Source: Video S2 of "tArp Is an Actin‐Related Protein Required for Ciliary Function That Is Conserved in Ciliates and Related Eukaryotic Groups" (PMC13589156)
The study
The authors trace which eukaryotes have tArp, an actin-related protein first found in Tetrahymena cilia, and delete its gene in Tetrahymena thermophila to examine its role in cilia.

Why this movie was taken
It is one of a set of high-speed recordings of ciliary motion in wild-type (B2086), two tARP knockout clones and two dynein mutants. This one is tARP KO#1, lacking the gene in both micro- and macronucleus, grown at 30°C in SPP medium. Single panel, greyscale transmitted light, 20× objective, no fluorescent marker. Recorded at 2,000 frames per second (0.5 ms apart); 150 frames would span about 75 ms if none were dropped, which is not stated. No clock or scale bar.

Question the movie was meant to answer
How do the somatic cilia of a cell without tArp move, in beat rate and in the angle of the effective stroke?

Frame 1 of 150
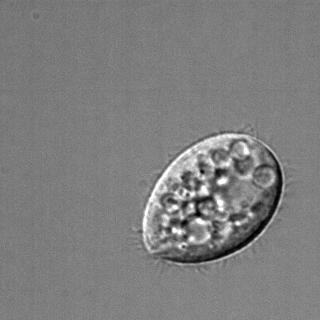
This is a single Tetrahymena thermophila cell, which swims by beating hundreds of somatic cilia arranged in lengthwise rows, each anchored by a basal body in the cortex. In each cilium, dynein arms use ATP to slide the nine outer doublet microtubules past one another, and the axoneme's linkages turn that sliding into bending. A stiff effective stroke pushes water toward the rear, a curved recovery stroke returns the cilium closer to the surface, and neighbours beat slightly out of phase as metachronal waves. Outer dynein arms mainly set beat frequency and inner arms mainly shape the bend, as known from other work. Here tArp is missing, so beat rate and effective-stroke angle test whether the axoneme needs it for normal motion.

The mutant still builds cilia: fine hairs project around much of the cell margin, most clearly along the lower flank and at both ends. They lean at different angles, as expected if they were caught at different beat phases, but one frame cannot show motion. The cell looks intact, its cytoplasm packed with vacuoles, probably mostly food vacuoles; the smooth area toward the broad end may be the macronucleus. The narrow, notched end is probably anterior, which swimming direction could test.

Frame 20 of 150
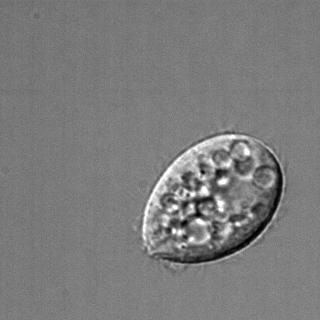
The tArp-less cilia are motile: within about 9.5 ms, if no frames were dropped, they change posture around the cell. Along the lower flank and broad end, hairs that stood out from the surface become harder to see and lie closer to it, while those beside the narrow end go from spread and fairly straight to bunched and curved. Dynein-driven sliding is therefore still being converted into bending. The curved, low postures suit a recovery stroke, though cilia bending out of focus would look similar. On the upper margin, the visible tuft shifts toward the narrow end, either as the same cilia swing or as a metachronal wave brings neighbours into view. No clear full cycle has been completed, so beat rate and stroke angle remain open.

The body and its vacuoles barely move. A freely swimming wild-type cell would typically cover a few micrometres in this time, so this cell is probably confined for recording, although weak thrust is possible.

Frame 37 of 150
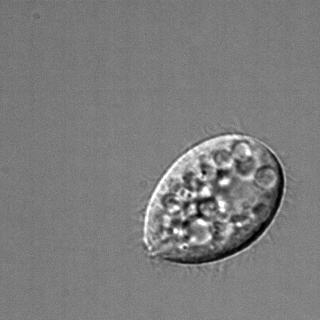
The cilia without tArp swing back out from the surface, so their bending reverses instead of stalling at one extreme. Along the lower flank and around the broad end, hairs that lay low or were hard to see stand out again by about 8.5 ms later, many fairly straight. The change builds gradually from the broad end's lower side, and the bunched, curved cilia below the narrow end give way to a row of shorter, separate hairs. On the upper margin, cilia now splay at mixed angles, some curved and some straight, so neighbours remain out of phase.

Dynein activity is probably switching between opposing sides of the axoneme, the usual explanation for alternating bends. The flank was already raised at frame 1 and sank soon after, whereas at frame 37 it is still rising; these are different points of the cycle, so their 18 ms spacing is shorter than one beat and gives no rate yet.

The whole cell shifts only about 1% of its length, partly toward the broad end, which does not yet settle its polarity.

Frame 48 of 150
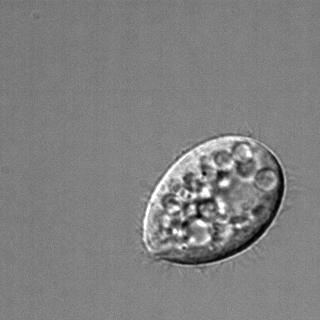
The cilia without tArp are now in different phases in different regions of the cell. On the upper margin toward the broad end, the splayed, curved cilia grow shorter and sparser in profile until only stubs remain after about 5.5 ms; they have probably swung down toward the surface or out of the focal plane. Along the lower flank, cilia still project and stand out more clearly, now over a longer stretch. Many of these raised, fairly straight cilia lean and sweep toward the broad end, while a bent clump among them edges toward the narrow end. A straight sweep and a bent return would suit effective and recovery strokes, with the broad end as the rear, but the profiles overlap too much to be sure. Beside the narrow end, longer, curved cilia appear partway through, then look shorter and lower.

The body also turns by about 1° in the image plane, swinging its narrow end toward the upper-margin side, which accounts for most of the small shift of the vacuoles. Unequal force on the two flanks would produce such a turn. The notch changes from a sharp point to a rounder tip with a dark crease; a slight roll, moving cilia at the notch or a focus shift could each explain that.

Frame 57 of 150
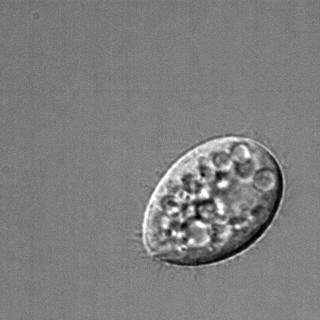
The cilia without tArp along the lower flank are entering another low phase: the hairs that stood out clearly 4.5 ms ago become fainter and shorter in profile, especially toward the broad end. They were also low at frame 20, but there they were near the middle of the low phase and here they are only starting it, so the 18.5 ms between these frames is less than a full cycle. The return to a low posture still strengthens the case for a repeating beat, although it comes from a group of cilia rather than one tracked axoneme.

Meanwhile, cilia rise again on the upper margin at the broad end, where only stubs remained, and a few stand out beside the narrow end. Opposite flanks are therefore still out of step.

The whole cell moves about 1% of its length toward the narrow end, opposite to part of its earlier shift, and turns back by about half a degree. Probably the body rocks as stroke phases change, since at this scale motion follows ciliary force almost instantly. This fits a narrow anterior end but does not prove it.

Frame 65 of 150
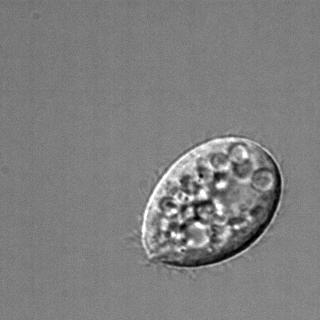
The cilia without tArp beside the narrow end bend into a new posture: below the tip, fairly straight, spread hairs become shorter, curved and bunched within about 4 ms, while on the opposite side of the tip they fan out longer. At the broad end, the visible upper-margin tuft moves toward the narrow end. Similar bunching and tuft displacement appeared at frame 20, so these regions are nearing a comparable phase. On the lower flank toward the broad end, profiles that had swung furthest toward the broad end at about frame 15 return to that turning point now, after about 25 ms. That is the first full cycle and gives roughly 40 Hz.

The whole cell moves another 1% of its length toward the narrow end, continuing its previous direction. Two successive shifts suggest net ciliary thrust and favour a narrow anterior, though a longer rocking cycle remains possible. The body has also turned back to its starting orientation, undoing the earlier swing of just over 1°, so the flanks' unequal push has reversed. The notch's tip sharpens again.

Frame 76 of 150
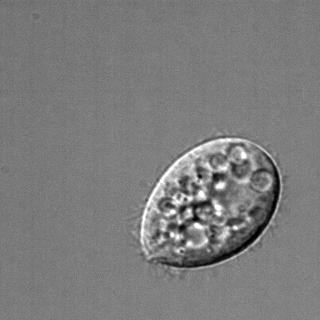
The cilia without tArp on the lower side of the broad end begin another raised phase. Hairs that were short and faint at frame 65 start to project again about 5.5 ms later, and a few also stand out around the broad tip. The previous rise on this side began around frame 25, so the onsets are about 25 ms apart, again roughly 40 Hz. Repeated cycling argues that this axoneme sustains a rhythm without tArp, but stroke angle still cannot be read from these overlapping profiles. Beside the narrow end, the long fan above the tip shortens while curved cilia remain bunched below it, so regional phase differences persist.

The whole cell shifts about another 1% of its length toward the narrow end, a third step in the same direction. Net thrust with an anterior narrow end becomes more likely, though these steps do not yet span a full beat. The notch's tip rounds and shows its dark crease again, while the body's orientation hardly changes. Slight rolling, cilia moving over the notch or a focus change are all possible.

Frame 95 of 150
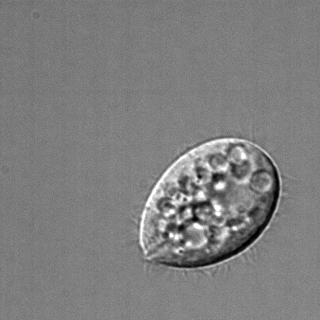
The cilia without tArp go through a coordinated raised phase over about 9.5 ms. It starts on the lower side of the broad end, then extends along the lower flank, where separate, fairly straight hairs replace the curved clump below the narrow end. On the upper margin, cilia splay out midway and are fainter again by the end, so this region still keeps its own timing. The lower flank last looked this clearly raised at frame 48. That spacing, about 23.5 ms, is close to the 25 ms cycle traced earlier, so roughly 40 Hz still holds.

The curved clump did not simply fade where it lay. A band of bent cilia has slid along the lower flank from nearer the broad end to below the narrow tip, over about half a cell length since frame 15. That is much further than one cilium can reach, so successive cilia must bend in turn, as in a metachronal wave. The raised hairs around it sweep mostly the other way, toward the broad end.

The broad end and most vacuoles stay almost in place, so the earlier steps toward the narrow end did not continue steadily, and the case for net thrust weakens. The notch sharpens gradually, with a line running inward from it, while the vacuoles stay similarly sharp; this favours a change at the notch, or a small roll, over refocusing. The line may belong to the oral region, which would suit a narrow anterior, but it is not resolved.

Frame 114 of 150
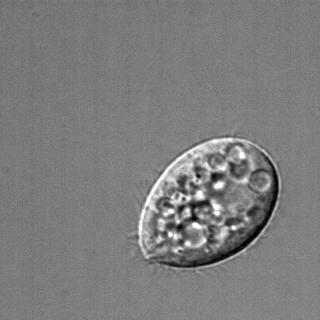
The cilia without tArp along the lower flank complete another raised phase and swing low again over about 9.5 ms. They still project early on, draw into curved clumps nearer the narrow end midway, then become short and faint. As they sink, longer cilia fan out beside the narrow end on its upper side, and the broad end's upper tuft shifts toward the narrow end, so the regions keep their staggered timing.

This combination resembles frames 20 and 65. The spacings, about 22.5 and 24.5 ms, are slightly short of the 25 ms between traced turning points, probably because these frames fall at slightly different points of the low phase. About 40 Hz is therefore still the better group estimate if no frames were dropped. Stroke angle remains unreadable.

The cell shifts by less than 1% of its length, mostly sideways, and the notch rounds as its inner line fades. That suits slight rocking with little net progress in this interval.

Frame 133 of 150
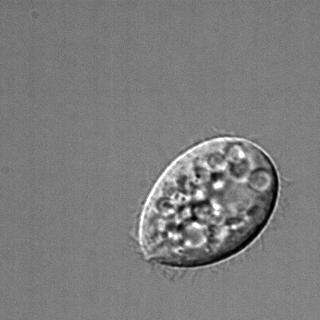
The cilia without tArp start another raised phase. The lower side of the broad end leads: its cilia were faint at frame 114, project by about frame 127, and by frame 133 stand out around the broad tip, some long and curved. Cilia just below the broad tip reach the same turning point near frames 34, 84 and 133, so two cycles take about 49.5 ms, or roughly 40 Hz if no frames were dropped. The two intervals are almost equal, which shows that the axonemes in this region keep repeating a steady cycle.

Below the narrow end, cilia spread and lengthen, then gather into curved clumps as another bent band slides toward the tip, while the long fan on the tip's upper side becomes short and bunched. The broad end's upper cilia also curve toward the narrow end. These regions therefore keep separate timing, as metachronal coupling would predict, but stroke angle remains unreadable.

The body and vacuoles barely move through nearly half a beat, so ciliary forces may be largely cancelling or confinement may be resisting them; weak thrust also remains possible.

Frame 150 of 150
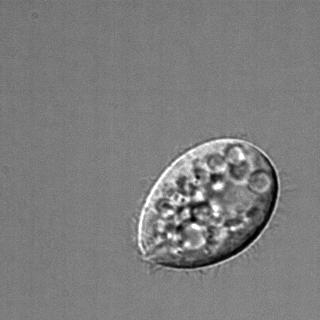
The cilia without tArp carry the raised phase from the broad end onto the lower flank, where separate, fairly straight hairs stand out by the last frame, while the curved clumps below the narrow end shrink toward the tip. On the upper margin, cilia splay midway and end as short stubs. Frames 48 and 95 showed a similar raised flank; two cycles in the 51 ms since frame 48 give about 39 Hz if no frames were dropped. With the turning points traced earlier, 39-40 Hz is reasonable for these cilia.

The cell shifts about 1% of its length, partly toward the narrow end, and the notch sharpens with its inner line clearer, as at frame 95. The body turns back by only about half a degree, so the brief swing of about 1° near frame 48 has not been repeated and does not follow each beat.

Over about three beats, then, these axonemes keep bending rhythmically and regions stay out of step, so tArp is not essential for motility. Whether its loss changes beat rate or effective-stroke angle needs the wild-type recordings and traces of single cilia.

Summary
Tetrahymena swims by beating rows of somatic cilia. In each axoneme, dynein slides the doublet microtubules and the resulting bends alternate; neighbours are usually staggered as metachronal waves. Here a cell lacking tArp, according to the caption, keeps this rhythm for about 75 ms if no frames were dropped. Lower-flank cilia are low near 9.5, 32 and 56.5 ms (frames 20, 65, 114) and clearly raised near 23.5, 47 and 74.5 ms (frames 48, 95, 150). Raised phases repeatedly start at the lower side of the broad end and involve the lower flank about 4 ms later, while cilia beside the narrow end and on the upper margin keep their own timing. A band of bent cilia travels along the lower flank toward the narrow end, over about half a cell length in 38 ms, and a later band follows it.

The body shifts in small steps that total about 4% of its length toward the narrow end, most of it between frames 48 and 76. This favours a narrow anterior. Near frame 48 the body also turns by about 1° and has turned back by frame 65; this does not recur with each beat. The notch sharpens and rounds repeatedly, by slight rolling, moving cilia or focus.

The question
The movie answers the question partly. Cilia of this presumed knockout cell are motile and cycle between raised and low postures. Traced turning points at the broad end (frames 34, 84, 133) and the repeat of the pattern around most of the margin give a cycle of 25-26 ms, about 39-40 Hz if no frames were dropped. The rhythm below the narrow end repeats a little later, after 28-29 ms. Wild-type cilia in SPP beat at about 42 Hz in another study (PMC9776847), so this one cell shows no gross slowing. In the single wild-type recording of this set the cilia repeat too irregularly for a firm rate.

Effective-stroke angle is not answered. On most of both flanks, raised profiles sweep mainly toward the broad end, as effective strokes should if the narrow end is anterior, and the wild-type cell shows the same direction. But the sweep and the return take similar times in profile here, profiles overlap, and the beat is three-dimensional. Whether losing tArp changes either measure needs more cells of both genotypes and confirmation of which clone this is.

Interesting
First, the band of bent cilia moves toward the narrow end while the raised cilia around it sweep mostly toward the broad end. Its path is much longer than one cilium, so it is probably a metachronal wave running opposite to the effective stroke. I am fairly sure of the movement, less sure which stroke is which. Single-cilium traces at higher magnification, with an oral marker for polarity, would test it.

Second, the cell drifts only about 4% of its length in three beats. The wild-type recording shows similarly slow creep, about 7% of its length in 60 ms and also narrow end first, far below the roughly 400 µm/s of free swimming (PMC9776847). Recording conditions such as confinement are therefore likelier than a loss of thrust, though one cell of each cannot exclude a mild loss. Free-swimming tracks and bead-flow measurements around knockout and wild-type cells would separate these.

Third, the rhythm looks steady: successive intervals at the broad end are 25 and 24.5 ms, with no sign of slowing. I am fairly confident for this region over two cycles. Longer recordings in both genotypes would show whether rhythm stability differs.

